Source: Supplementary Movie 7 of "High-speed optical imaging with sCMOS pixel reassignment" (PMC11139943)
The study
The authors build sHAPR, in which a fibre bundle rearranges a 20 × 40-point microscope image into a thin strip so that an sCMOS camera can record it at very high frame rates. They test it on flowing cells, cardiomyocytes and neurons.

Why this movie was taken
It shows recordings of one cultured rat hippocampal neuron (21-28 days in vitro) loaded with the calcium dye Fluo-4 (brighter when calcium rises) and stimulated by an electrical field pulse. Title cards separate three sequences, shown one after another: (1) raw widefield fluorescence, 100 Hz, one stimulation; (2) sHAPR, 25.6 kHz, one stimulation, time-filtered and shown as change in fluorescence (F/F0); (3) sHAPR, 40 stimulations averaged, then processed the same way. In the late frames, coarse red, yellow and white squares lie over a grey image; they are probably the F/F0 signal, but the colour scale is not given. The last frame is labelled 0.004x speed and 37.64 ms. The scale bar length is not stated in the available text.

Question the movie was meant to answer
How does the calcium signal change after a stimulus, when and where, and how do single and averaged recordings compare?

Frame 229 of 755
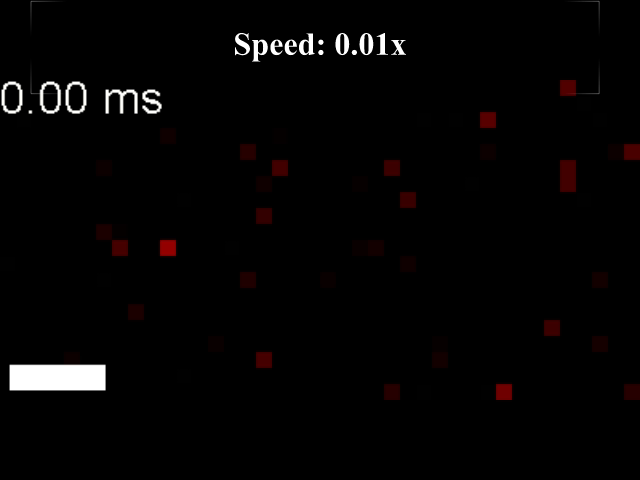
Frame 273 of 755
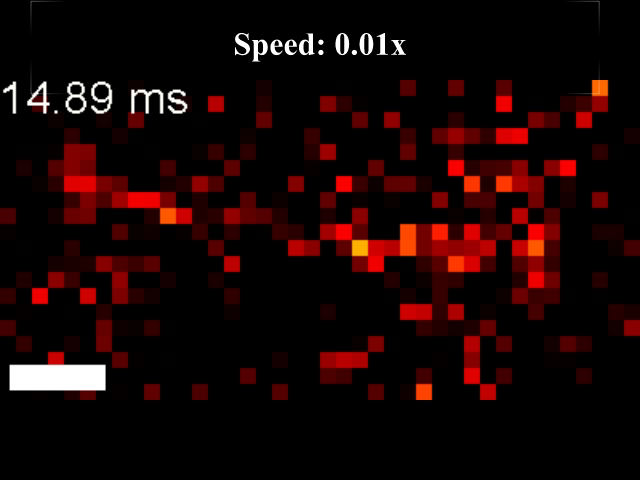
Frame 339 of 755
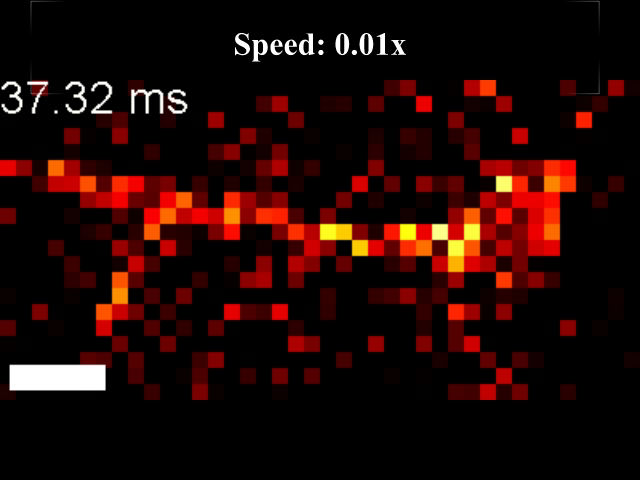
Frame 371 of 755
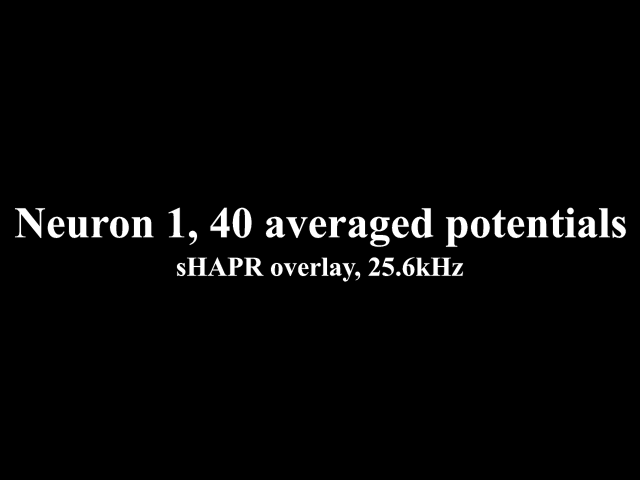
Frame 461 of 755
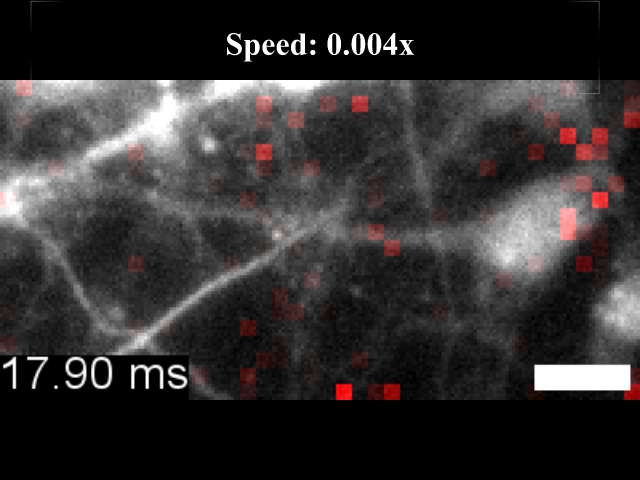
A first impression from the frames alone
A second calcium gain occurs about 25 ms after the first, outside the time covered by the average. Frames show: after a plateau, F/F0 climbs again from about 35 to 46 ms, strongly in the soma and near dendrite and little in the side branch. The averaged sequence ends about 17-18 ms after its own onset, so it cannot say whether this gain is typical. Known: channels opened by one spike close within milliseconds. Inference: a second spike, recurrent synaptic input or store release could add calcium. It also comes near the end of the recording, where a time filter can distort a signal in proportion to its size, so quiet empty areas do not exclude a processing effect.

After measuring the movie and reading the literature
Calcium rises twice in one stimulated neuron
In one recording of one neuron, calcium rose, held level, then rose again about 20 milliseconds later while the stated 300-millisecond electrical pulse was probably still on, which suggests, but does not prove, that the cell fired again.

What cannot be tested comes first. There is one single trial of one neuron, no voltage record, no blocker and no unfiltered trace, so the cause of this event is untested.

When a neuron fires, channels admit calcium for a few milliseconds and the dye brightens. In the single high-speed trial of Movie 7, calcium rises from about 10 ms, holds level from 18 to 32 ms, then rises again to the end. Using masks drawn from a separate widefield trial, 43 of 45 soma cells, 21 of 22 near-dendrite cells and 36 of 37 far-dendrite cells are brighter late than on the plateau, against 43 of 91 bright non-responding cells. The first reader's observation is confirmed for soma and main dendrite. The side branch (3 of 4 cells) is too small to contrast.

Shared flicker is real, but subtracting it leaves the gain. The time filter spans 0.8 ms and the records ran for over a second before cropping, so an end effect is unlikely.

The shape is less certain than I first thought. Two sigmoids put the midpoints about 24 ms apart, but a plateau followed by a straight ramp from about 31 ms fits equally well; a gradual rise with no plateau does not. So a delayed second gain is seen, and a sharp step is not established.

The likely cause lies in the Methods: pulses of 300 ms at 30 V, drawn so in Fig. 4a. If the clip starts at stimulation, as the supplement says of its crops, the field was still on. Similar cultures need about a millisecond of field to excite dendrites (PMC4506053), so repeated firing is expected, and calcium from spikes 24 ms apart should add (PMC6664352). The nearest known result is summation with a proximal bias at 40 Hz in thalamic neurons (PMC3749121). I put a second spike at about 0.65. Continued entry without a spike, store release and slow spread remain possible; the ramp fit favours none over the others.

Whether it recurs is unknown: 0 of 4 other movies can show it. The averaged clip ends about 17.6 ms after onset. One averaged pixel in Fig. 4b is flat to about 47 ms; this speaks mildly against a time-locked second gain there, but ends about where it would fall.

What is new is small: one unremarked example. Its use is a caution that one long pulse need not mean one spike. Single-trial traces and a 1 ms pulse would test it.

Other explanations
1. Continued calcium entry under a sustained field, without a discrete second spike (about 0.15). For: a ramp fits as well as a step. Against: a plateau of over 10 ms comes first. Untested.

2. Store release, or slow spread to the soma centre (about 0.1). For: largest relative gain in the soma; ramp shape allowed. Against: the dendrite gains at the same time (36.6-39.4 v 37.3-39.2 ms midpoints); gradual rise without a plateau fits worse. Untested.

3. Recurrent synaptic input as the trigger of a second spike (about 0.15, included in the 0.65). No blockers listed in the Methods passages. 43/91 bright non-responders brighten, so no network event is visible, though one is not excluded.

4. Flicker or illumination drift (about 0.05). Flicker is real, and quiet cells rise slightly (0.022 to 0.030). Against: correction leaves the gain, and it is near chance outside the responding cell.

5. End-of-record filter effect (under 0.03). The window is 20 samples, 0.8 ms; records were 30,000 frames before cropping. That filtering preceded cropping follows SI order only.

6. Display scaling (under 0.03). Few cells clip.

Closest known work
Nearest: PMC3749121 (passages opened). Evoked spikes give dendritic calcium that summates almost linearly for 4-5 spikes, and 40 Hz raises the gain proximally but not beyond 120 µm. Same: summation, proximal bias. Differs: thalamic reticular cells in slice, patch-evoked spikes, two-photon imaging. Left as new: only one unremarked example in a cultured hippocampal neuron.
- PMC4506053 (passages opened): rat hippocampal cultures, Fluo-4, platinum wires 1 mm above, up to 30 V; dendritic chronaxie about 1 ms. Differs: population thresholds, no within-trial second gain in the passages read.
- PMC6664352 (passages opened): one spike's dendritic calcium rises in under 2 ms and decays with about 70 ms, so spikes 24 ms apart should add.
- PMC11884961 (passages opened): Fluo-4 AM at 2 kHz during pulse trains. Differs: slices; no second gain after one pulse in the passages read.
- PMC10170002 (abstract only): evoked reverberation in cultured networks.

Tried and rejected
- My first claim of a second 'step': a delayed ramp fits as well, so I now say second gain.
- My first masks used late brightness; masks from the widefield trial give the same result.
- First grid was two rows too low; corrected.
- Dip at 28 ms as decay: partly flicker.
- Apparent re-rise in neuron 3 widefield (1.12 to 1.32): vanishes against non-responders (1.22 to 1.21).
- Small averaged dendritic rise at 27-28 ms (0.46 to 0.54): earlier relative to onset, and colour clipping makes it unsafe.
- Side branch as a contrast: only 4 unbiased cells.

